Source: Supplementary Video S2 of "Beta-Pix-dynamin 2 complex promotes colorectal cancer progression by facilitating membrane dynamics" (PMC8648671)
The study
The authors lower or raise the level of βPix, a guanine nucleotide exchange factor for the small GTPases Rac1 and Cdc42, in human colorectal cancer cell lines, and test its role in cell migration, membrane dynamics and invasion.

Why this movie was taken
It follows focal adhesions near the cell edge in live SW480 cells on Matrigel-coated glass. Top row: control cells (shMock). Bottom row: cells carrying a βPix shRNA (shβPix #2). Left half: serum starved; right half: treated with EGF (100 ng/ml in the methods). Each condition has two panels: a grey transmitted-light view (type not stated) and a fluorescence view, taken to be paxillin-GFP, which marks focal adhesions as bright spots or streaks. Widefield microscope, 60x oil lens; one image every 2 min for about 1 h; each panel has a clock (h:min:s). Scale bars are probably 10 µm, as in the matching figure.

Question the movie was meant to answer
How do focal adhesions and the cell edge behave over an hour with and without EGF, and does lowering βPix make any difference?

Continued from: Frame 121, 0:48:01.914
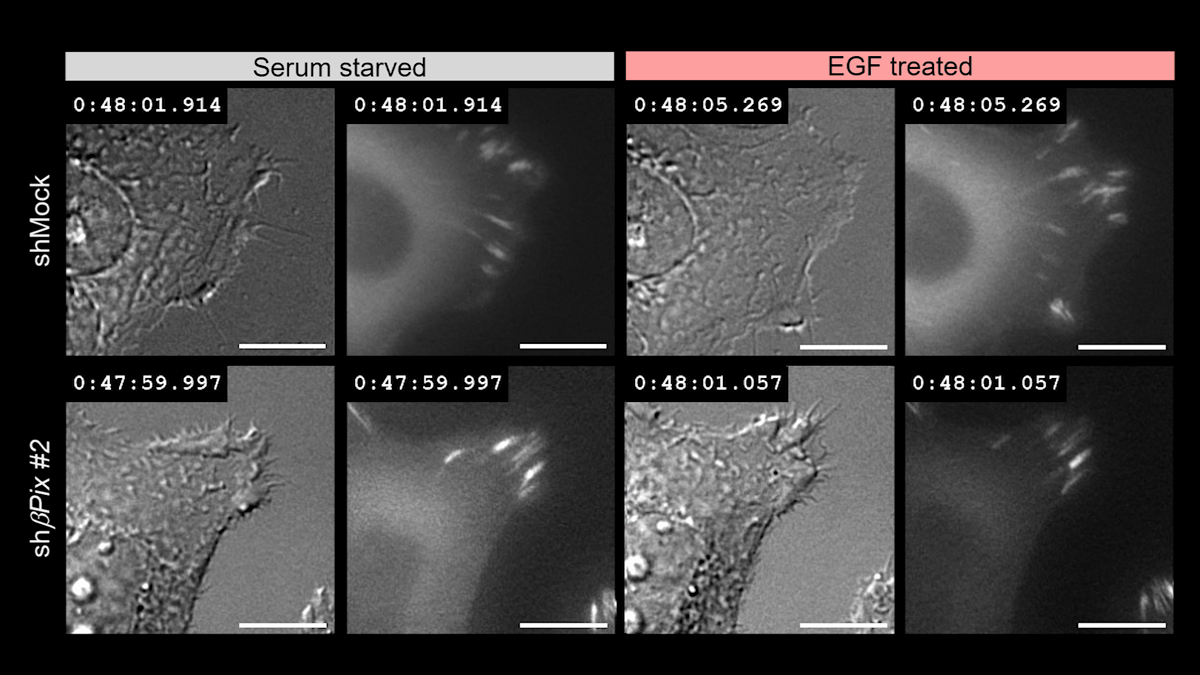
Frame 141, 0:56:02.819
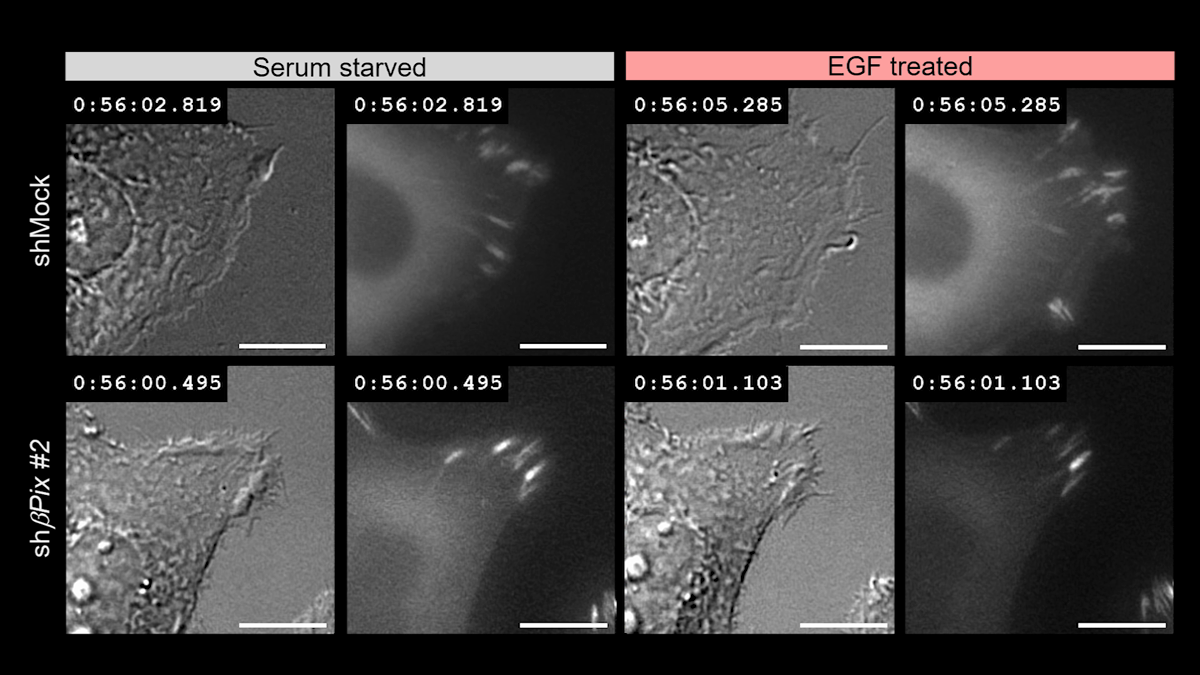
The starved control cell now changes how its edge is built more than where it lies. Its long spikes disappear between fifty and fifty-four minutes, leaving a smoother margin and a thin sheet along the lower flank. That flank gains no ground and no new paxillin streak, so branched actin probably replaces, or fills in between, the bundled actin of the spikes. Anchoring is confined to the upper corner, where the outer paxillin patch persists and weaker spots lie just beyond it.

In the EGF-treated control, the flank refills by fifty-four minutes. Two minutes later, a curled fold appears there, probably ruffling membrane, and a spike of about 6 µm projects from the upper corner. The tip and lower-corner paxillin patches persist, while the lower inner streaks have almost gone.

The knockdown cell repeatedly raises and flattens ruffles along its upper margin in both conditions, then regains short spikes, over adhesions that stay at the same sites. This persistence again separates membrane motion from anchorage, and fits reduced coupling without proving it. With EGF, the streak at the top of the corner keeps dimming while the brightest one stays strong. Uniform bleaching cannot explain that, although a small focus tilt could, so adhesion loss probably continues here even though no replacement forms ahead.

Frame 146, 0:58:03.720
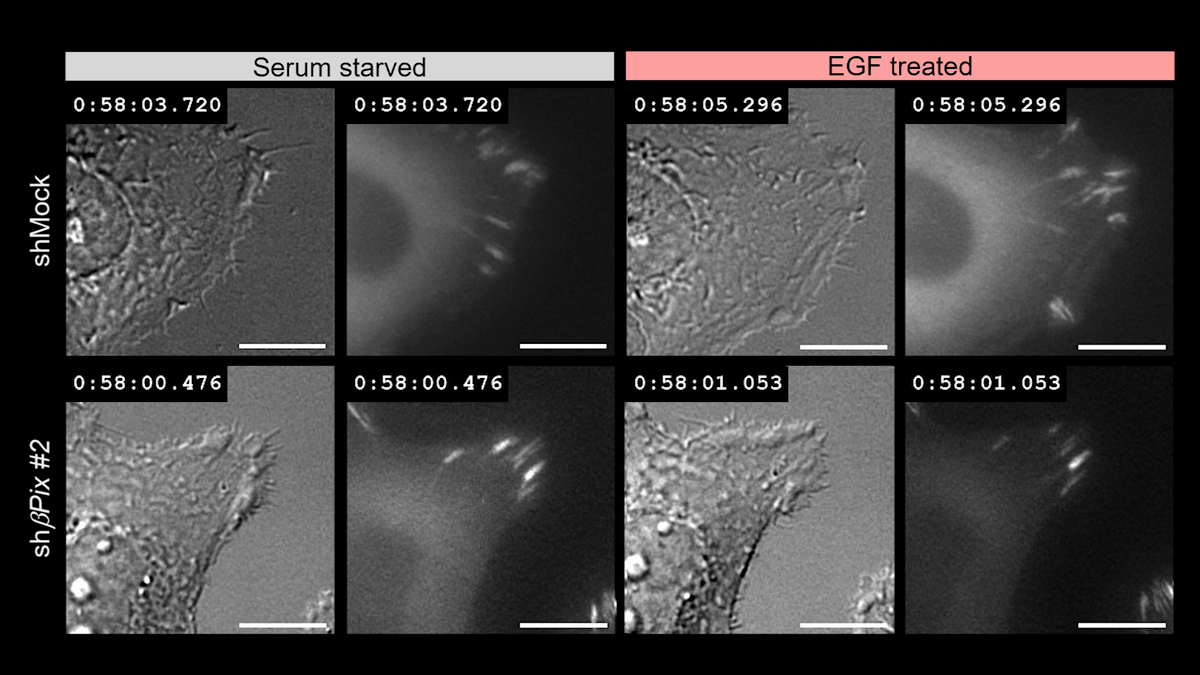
The starved control cell returns to making spikes, so its smooth sheet of the last few minutes was a passing state rather than a lasting switch to branched actin. A spike at its upper corner now reaches roughly 3-4 µm beyond the previous margin, which favours a new filopodium over a retraction fibre. Shorter spikes reappear along the flank, while the paxillin streaks beneath, and the newer patch at the corner, hardly change.

The EGF-treated control does almost the reverse: its long corner spike and curled fold are gone, and the flank has refilled to a nearly straight edge, backed by parallel ridges and fringed with short spikes. Its tip and lower-corner paxillin patches hold, so the membrane again spans the same integrin anchors.

The starved knockdown cell's ruffle along the upper margin breaks into rounded folds near the corner, whereas the EGF-treated knockdown mostly reshapes its ruffles and short spikes. Neither shows new anchorage. Edge activity therefore persists with less βPix; whether βPix helps convert it into anchored advance needs more cells.

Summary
SW480 cells grip Matrigel through integrin adhesions, marked by paxillin-GFP, while actin remodels the membrane above. Spikes and ruffles changed within minutes in all four recordings, but main adhesions lasted tens of minutes. The EGF-treated control cell spread a thin sheet by 16 min, gathered paxillin beneath its lower flank into a streak by 20-24 min, and reinforced that and the upper tip by 32-36 min. Its front ended about 3-4 µm further out. From about 34 min its margin fluctuated between these anchors while the inner streaks faded, the lower ones almost completely: new attachments formed ahead of slow loss behind. The starved control kept most of its streaks, but its upper corner advanced 2-3 µm, with a new paxillin spot by 20-24 min about 4 µm outside the original adhesion and a strong patch by 44 min. The knockdown cell ruffled and made spikes in both conditions over a corner cluster that stayed in place. Starved, a weak streak grew and the thin upper link faded; with EGF, the streak at the top of the corner lost most of its paxillin. Neither gained a lasting anchored sheet.

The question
Partly answered. Edges are active with or without EGF, while adhesions turn over slowly. The adhesion pattern at 58 min, corrected for drift and compared with that at 2 min, correlates 0.28 in the EGF-treated control, 0.59 in the starved control, and 0.77 and 0.82 in the knockdown with and without EGF. So the control remodels its anchorage more, and more still in the EGF hour, whereas the knockdown changes little in either. This fits βPix helping convert edge activity into new anchorage and turnover, as in other cells where it supports protrusion and speeds adhesion disassembly (PMC6686007). It argues against full βPix levels being required for ruffles or spikes. Because fibroblasts without Rac1 lose ruffles but keep filopodia and focal adhesions (PMC3817791), the knockdown's ruffling suggests that some Rac activity remains. One cell per condition, one shRNA, no rescue and different starting shapes prevent a firm conclusion.

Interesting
First, each starved cell's adhesion pattern grows steadily more like the start of its EGF recording, from a correlation of 0.56 to 0.87 in the control and 0.74 to 0.90 in the knockdown. EGF was therefore very probably added after starved filming of the same cell, and the control's corner advance had begun beforehand, so time and EGF are confounded. Fairly sure; test with acquisition times and a vehicle-only second hour.

Second, adhesion loss is selective. The EGF-treated control's lower inner streaks vanish while its tip and lower-corner patches stay bright, and in the EGF-treated knockdown the upper streak falls from about equal to the brightest one to about a fifth of it. Uniform bleaching cannot explain this, though a focus tilt could. Load may shift to stronger anchors, releasing others; the knockdown would then differ mainly in not building replacements ahead. The fading is fairly certain, the cause is not; test with TIRF imaging, a second adhesion marker and traction-force maps.

Third, the knockdown's spikes reach about 5-8 µm with and without EGF, and one grew about 5 µm in two minutes, over adhesions that stayed in place. Filopodia may depend less on βPix than anchored spreading does, perhaps using formins or another Cdc42 activator. Moderately sure they are filopodia; test with LifeAct and fascin imaging, formin inhibition, and βPix knockout with rescue by wild-type or GEF-dead protein.

